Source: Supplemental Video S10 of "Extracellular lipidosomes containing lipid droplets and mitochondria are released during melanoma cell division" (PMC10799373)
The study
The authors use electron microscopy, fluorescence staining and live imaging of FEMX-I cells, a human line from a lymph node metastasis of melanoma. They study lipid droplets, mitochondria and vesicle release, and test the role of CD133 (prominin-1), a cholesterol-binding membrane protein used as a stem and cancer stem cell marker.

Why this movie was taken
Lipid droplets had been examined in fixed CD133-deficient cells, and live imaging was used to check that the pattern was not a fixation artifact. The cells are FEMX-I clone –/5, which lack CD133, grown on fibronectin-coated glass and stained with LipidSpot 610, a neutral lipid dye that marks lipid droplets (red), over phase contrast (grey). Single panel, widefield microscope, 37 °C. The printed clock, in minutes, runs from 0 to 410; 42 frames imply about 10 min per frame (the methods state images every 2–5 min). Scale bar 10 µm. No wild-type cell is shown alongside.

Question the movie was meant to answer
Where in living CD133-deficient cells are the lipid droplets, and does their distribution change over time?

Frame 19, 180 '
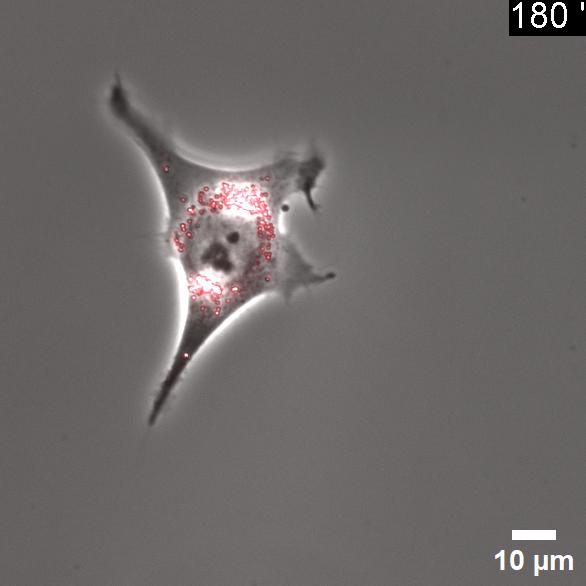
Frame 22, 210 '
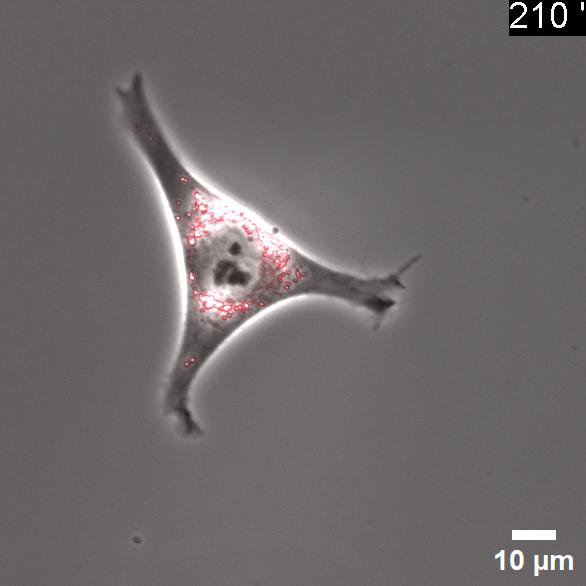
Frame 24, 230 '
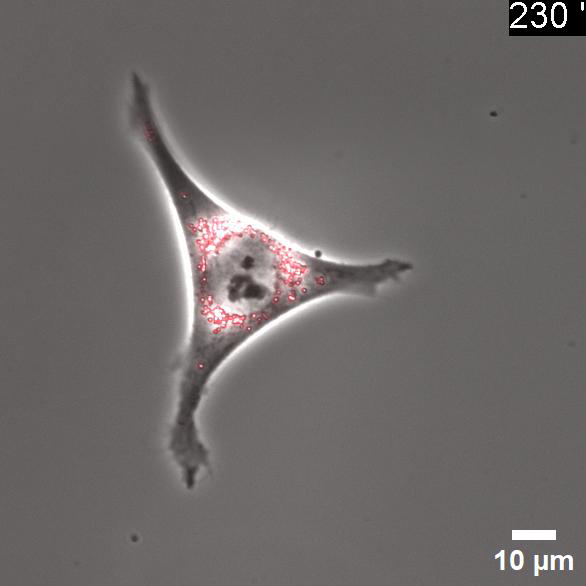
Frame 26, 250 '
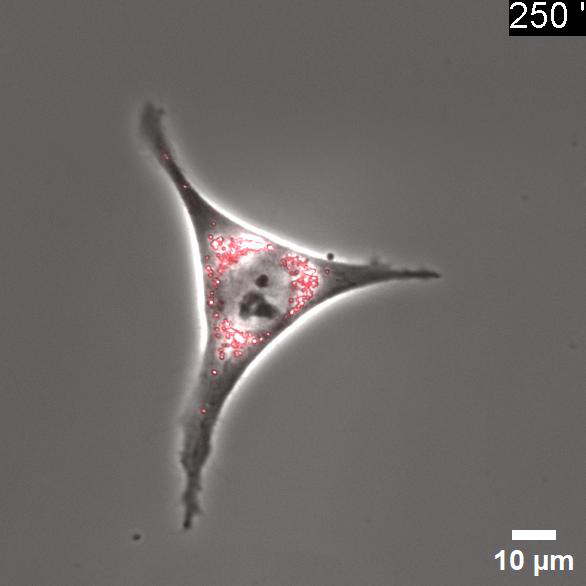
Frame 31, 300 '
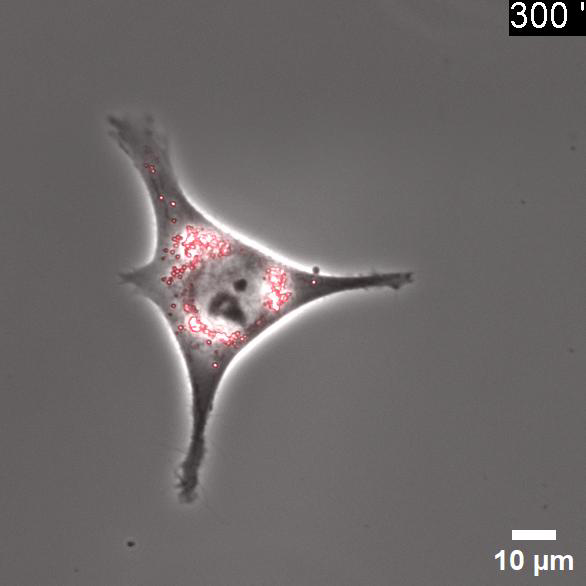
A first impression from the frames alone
The nucleus appears to rotate, mainly one way, and the droplet caps may be partly dragged with it. Seen: the nucleolar line keeps a similar tilt to about 180 min. It then turns anticlockwise by roughly 25 degrees by 210-230 min, and clockwise by roughly 60-70 degrees by 370 min, with clear steps at 310-320 and 330-350 min. It turns partly back by 410 min. Angles are eyeballed from the contact sheets. The notes track nuclear translation only. During the clockwise turn, the droplet cap facing the new arm slides toward the tail cap to form the crescent, and a gap opens on the side it left, the same rotational sense. Known: dynein, microtubules and actin flow can rotate interphase nuclei. Inference: torque from unequally pulling arms, or cytoplasmic shear around the nucleus, could rearrange droplets without transport of single droplets, giving an alternative to pure shape-driven rearrangement. The caps later refill the gap, so any coupling is partial.

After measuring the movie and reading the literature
One cell's nucleus turns; droplets mostly don't follow
In the one melanoma cell filmed here the nucleus turns by about 80 degrees while the cell's three arms stay within about 20 degrees of their directions, and the lipid droplets around it do not turn with it as one body, although weak or local dragging is not ruled out.

What cannot be answered comes first. Nothing here tests what turns the nucleus: there is no cytoskeletal label, inhibitor or confocal stack. I also did not test cell shape directly against droplet position. Those parts are inference.

The nucleus of this CD133-deficient melanoma cell turns (1 of 1 cell in the movie). The line joining its nucleoli sits near 50-60 degrees for three hours, rises to 88 by 220 min, falls to 7 by 370 min and returns to 35. The eyeballed reading was close; the clockwise turn is nearer 80 than 60-70 degrees. It is not only one nucleolus changing shape: the large nucleolus registered alone follows the line, and so does nuclear texture with both nucleoli masked (r 0.81 over 41 steps). In the eight largest steps texture favoured the measured turn over none in six, tied in one and opposed it in one, where a nucleolus fragment had been lost. A small tilt is possible. The arms kept within about 20 degrees of their directions, so the cell outline did not turn along.

The claim that droplet caps are dragged is weak but not dead. About the nuclear centre, droplets shifted about -20 degrees for -81 of nuclear turn, slope 0.15; adding full artificial co-rotation gave 1.18. Rigid carrying is therefore unlikely. Against me, the nearest droplet shell correlates at one of three lags (0.42), and droplets measured about the small nucleolus correlate at 0.57-0.80, which a frozen-droplet simulation did not explain. The cap that forms the crescent moves with the nucleus for about 30 min, then moves back while the nucleus keeps turning. A protrusion disappears during the slide, and droplets leave the side where the cell edge closes on the nucleus. That favours shape, at about even odds.

Elsewhere the turn is firm in 1 of 5 movies opened: one of two clone cells in S11, about 94 degrees, mostly before rounding. Its neighbour stayed within 20 degrees while trackable, and one wild-type cell in S6 is suggestive, about 30 degrees. S9 was unreliable; S1 and S2 were not testable. No link to CD133 is supported.

I found no rotation in the paper's text, Fig. 10 or the supplement's text. The nearest paper opened reports rotating nuclei in Caco-2 cells; the classic fibroblast work could not be retrieved. What is new is a one-cell measurement with a droplet test: real, modest and of a known kind.

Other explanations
1. Partial drag of near-nuclear droplets (0.3 as a meaningful contributor). For: same sense in frames 30-33; near-shell lag-2 r 0.42; r 0.57-0.80 about the small nucleolus, which a frozen-droplet simulation did not reproduce as an origin artefact (r -0.03). Against: r 0.21-0.29 about two other origins, no consistent near-shell result across lags, and the cap reverses while the nucleus keeps turning.
2. Only the large nucleolus reshapes (0.02). Against: masked texture.
3. Mainly out-of-plane tilt (0.04). Against: fairly steady spacing; a small tilt is not excluded in one widefield plane.
4. Whole-cell or stage rotation (<0.02 in the main cell). Against: static arms. Not measured in S11 or S6.
5. Effect of CD133 loss (0.05). Against: a suggestive turn in 1 wild-type cell. Rates were not compared; cannot be settled with these counts.
6. Torque from unequally pulling arms: untested. The turn falls in the three-armed period, a coincidence in one cell.

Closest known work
Nearest paper opened: PMC6237597 (passages), which reports rotational motion of the nucleus in Caco-2 cells, said to appear actomyosin-driven. Same: the nucleus rotates. Differs: a differentiating epithelial sheet, no lipid droplets and, in the passages read, no comparison with the outline of a single migrating cell. Left as new: a single-cell measurement in a melanoma line, with a test of droplet co-rotation.
Not opened, abstracts only: PMC5974301 (nuclear re-orientation during front-rear polarisation, actin cap) and PMC7759381 (organelles co-moving with cytoskeleton in frog egg extract).
From memory only, not retrieved: dynein-driven nuclear rotation in motile fibroblasts and actomyosin-driven rotation on patterned cells; a guessed id was not in the collection. The search is therefore weak for the best-known prior work.

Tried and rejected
First nucleolus tracker picked wrong objects at frames 14-21, replaced. First masked-texture test removed most of the nucleus and was void, redone. First ellipse script returned nothing, redone; the fits are approximate, poor before frame 19 and at frame 42. Droplet correlation about the small nucleolus was set aside because two other origins gave 0.29 or less, but the frozen-droplet simulation did not explain it, so it stays as unexplained evidence for drag. First S11 right-cell track left the nucleus, redone from frame 12. S9 angles not used.

